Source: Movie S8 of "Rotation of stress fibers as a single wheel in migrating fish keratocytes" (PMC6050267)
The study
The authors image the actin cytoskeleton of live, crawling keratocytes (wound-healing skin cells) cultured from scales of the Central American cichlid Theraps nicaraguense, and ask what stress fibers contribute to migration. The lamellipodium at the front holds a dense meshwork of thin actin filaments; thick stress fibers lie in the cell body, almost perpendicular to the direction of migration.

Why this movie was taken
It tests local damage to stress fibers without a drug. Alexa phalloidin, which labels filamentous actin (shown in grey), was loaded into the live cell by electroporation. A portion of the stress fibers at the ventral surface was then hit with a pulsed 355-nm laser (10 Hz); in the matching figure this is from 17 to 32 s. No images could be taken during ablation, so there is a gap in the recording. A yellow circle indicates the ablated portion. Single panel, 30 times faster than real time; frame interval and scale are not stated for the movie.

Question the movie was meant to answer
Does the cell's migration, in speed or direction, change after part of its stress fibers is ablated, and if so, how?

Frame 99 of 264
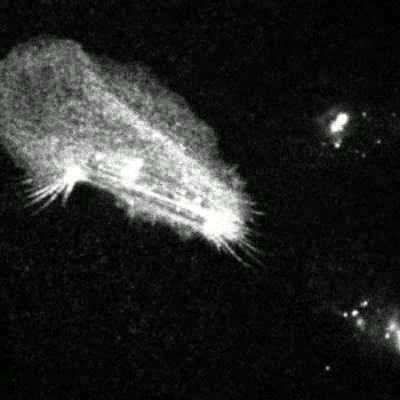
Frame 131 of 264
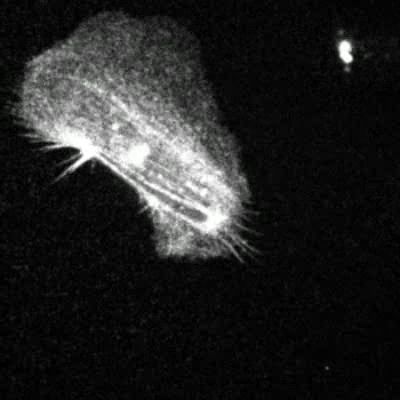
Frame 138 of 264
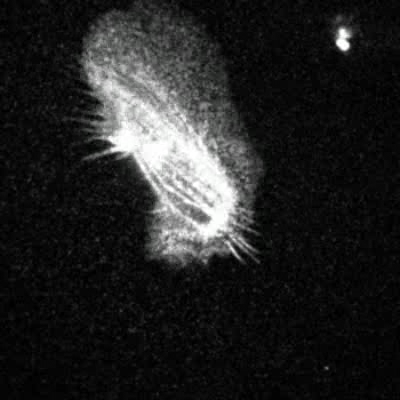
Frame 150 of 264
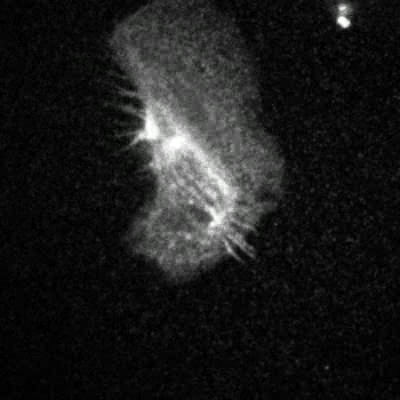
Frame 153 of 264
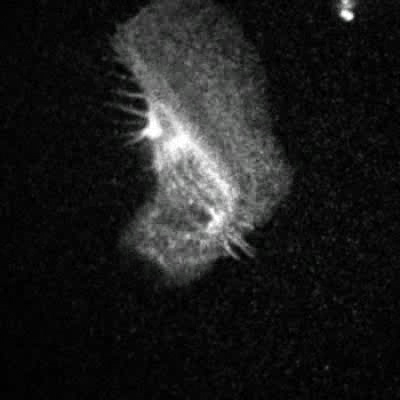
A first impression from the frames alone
The stalled leading edge may be remade into the transverse band of the new direction. A dense ridge remains where the oblique edge stalled, and fainter lamellipodium grows beyond it (frames 76-121). By frames 128-138 the ridge resolves into fine parallel strands drawn toward the body. From frame 150 a bright band lies in about this place, at the front side of the body, running to the pivot corner. The original bundles lie behind it and become speckled by frames 166-175. The band turning smoothly with the cell may therefore be partly a replacement: compacted lamellipodial network bundled by myosin, rather than old stress fibers carried round. Arcs formed from lamellipodial actin are known precursors of contractile bundles in other cells. Here the link is an inference, since the ridge and band are not tracked continuously through the fast sweep and focus change.

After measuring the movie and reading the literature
Stalled cell edge leaves actin for new band
In one laser-hit crawling fish skin cell, a line of dense actin stayed behind where part of the edge stalled and new edge grew past it, and as the cell swung round this line appeared to join the middle of the bright band in front of the cell body; what bundles it, and whether the laser mattered, is untested.

Limits first: this is one cell and one turn, phalloidin only, one focal plane. No myosin, photomarking or z-stack exists for it, so what bundles the actin, and whether the ablation matters, is untested.

The first reader saw dense actin remaining where the oblique edge stalled and guessed that it became the transverse band of the new direction, but could not follow it. The stall is real on 3 of 10 scan lines (edge at 23-25 px, frames 62-76); on the other 7 the edge crept. A crest grows just inside the stalled part, and 17-25 px behind the creeping part, from none at frame 66 to 1.2-1.35 times its inner side by frames 78-130. An identical search further in gives 1.01-1.05 to frame 118 and up to 1.12 later. It drifts about 2 px or less, with a still stage. So it is a structure and not a step in brightness.

Normalised kymographs show the line upright until about frame 132, then swept in the new direction through the display change at 143 and the blur at 150-153. Optical flow, which knows nothing of ridges, carries 10 of 10 ridge points into the band, as judged by eye, at frame 158. Ten of 10 points from 28 px ahead reach its front rim, about 14 px from the ridge. Ten of 12 old-bundle points end behind the band and 2 near its rear, with median errors of 2-6 px.

Several results go the other way. Automatic path trackers failed on many lines; backward paths at two pivot-side lines lead to behind the ridge. Old bundles were sampled only on the pivot-side half, and further left they close up on the ridge by about frame 160. There is no clear drawing toward the body on the pivot half, since ridge and bundles move alike. The upper-left end joins the rear margin. So the link holds for the middle of the band, a mixed origin is possible, and wholesale replacement is not shown.

By eye, 2 of 4 opened movies show a similar line without ablation (S5, S4); S9, with no stall, does not. The line itself is probably ordinary behaviour.

Fig. 5A stops at 128 s, before the ridge, and text and supplement do not mention it. The nearest paper opened shows arcs from lamellipodial actin fusing into stress fibres in U2OS cells. What is left is a keratocyte case during a turn. Svitkina 1997 could not be opened and may cover the principle.

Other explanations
1. Old ventral bundles make the band, or a large share of it (about 20%). For: the paper's rotating wheel; backward paths at d=120 and 132 lead to behind the ridge; rear bundles close up on it at d about 48-60 by about 160; no old-bundle points sampled at d<72. Against: 10 of 12 sampled points end at s<=-1 and the other 2 at 3 and 7, the ridge being at 30-44. A mixed origin is possible.
2. Height or projection effect: the front wall of the body comes into focus over unrelated lamellipodial actin (about 15%). For: display/focus changes at 143 and 150-154, near-saturated band. Against: the ridge precedes these frames by 60 and its trace passes through them.
3. Only an intensity step between dense old and thin new lamellipodium (about 5%). Against: a peak of 1.2-1.35, later with nearly equal sides.
4. Dorsal fold or ruffle at the edge (about 10%). Not excluded in 2D; against it, immobility for about 50 frames and straight parallel strands.
5. Phalloidin stabilisation lengthens the ridge's life: untested, and compatible with the main reading.

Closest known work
Nearest opened: PMC4714978 (passages read; U2OS cells): transverse arcs derive from lamellipodial actin, flow centripetally, fuse and become thick ventral stress fibres; cites Burnette 2011 and Hotulainen & Lappalainen 2006. Same: lamellipodium-derived line gathered into a transverse bundle. Left as new: a fast keratocyte, a stalled flank as source, and the handover during a large turn, in 1 cell and without markers.
PMC12582641 (passages read; keratocyte review 2025): stress fibre contraction rotates the body; asymmetry turns the cell; in collectives, cables at the lamellipodium/body border appear transformed from single-cell stress fibres. No stalled-edge origin in the passages read.
PMC5039689 (passages read): stiffness-dependent transverse actomyosin fibres in keratocytes; origin not addressed in the passages read.
PMC3718327 (passages read): review of arcs and stress fibre subtypes.
PMC2139803 (Svitkina 1997): could not be opened. From memory it proposes contraction of lamellipodial actin-myosin network into boundary bundles in keratocytes; it may already cover the principle. A lead, not tested.
Burnette 2011: not found by search; known through citations and memory.

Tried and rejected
Path-following across the ridge: jumped to rear bundles on d=60, 72, 84 in a check, stuck on retraction fibres on d=0, 12, 24 in a check, left the ridge on d=120 and 144; backward paths converge on strong lines from many starts, so they are biased and not counted for the claim, though those at d=120 and 132 speak against it for the pivot end. Raw kymographs saturated, redone normalised. S5/S4 kymographs: 25 frames, weak line. S6 not usable. Debris readings at frames 66 and 76 picked another object. No scale or clock is stated for the movie, so values are px and frames.

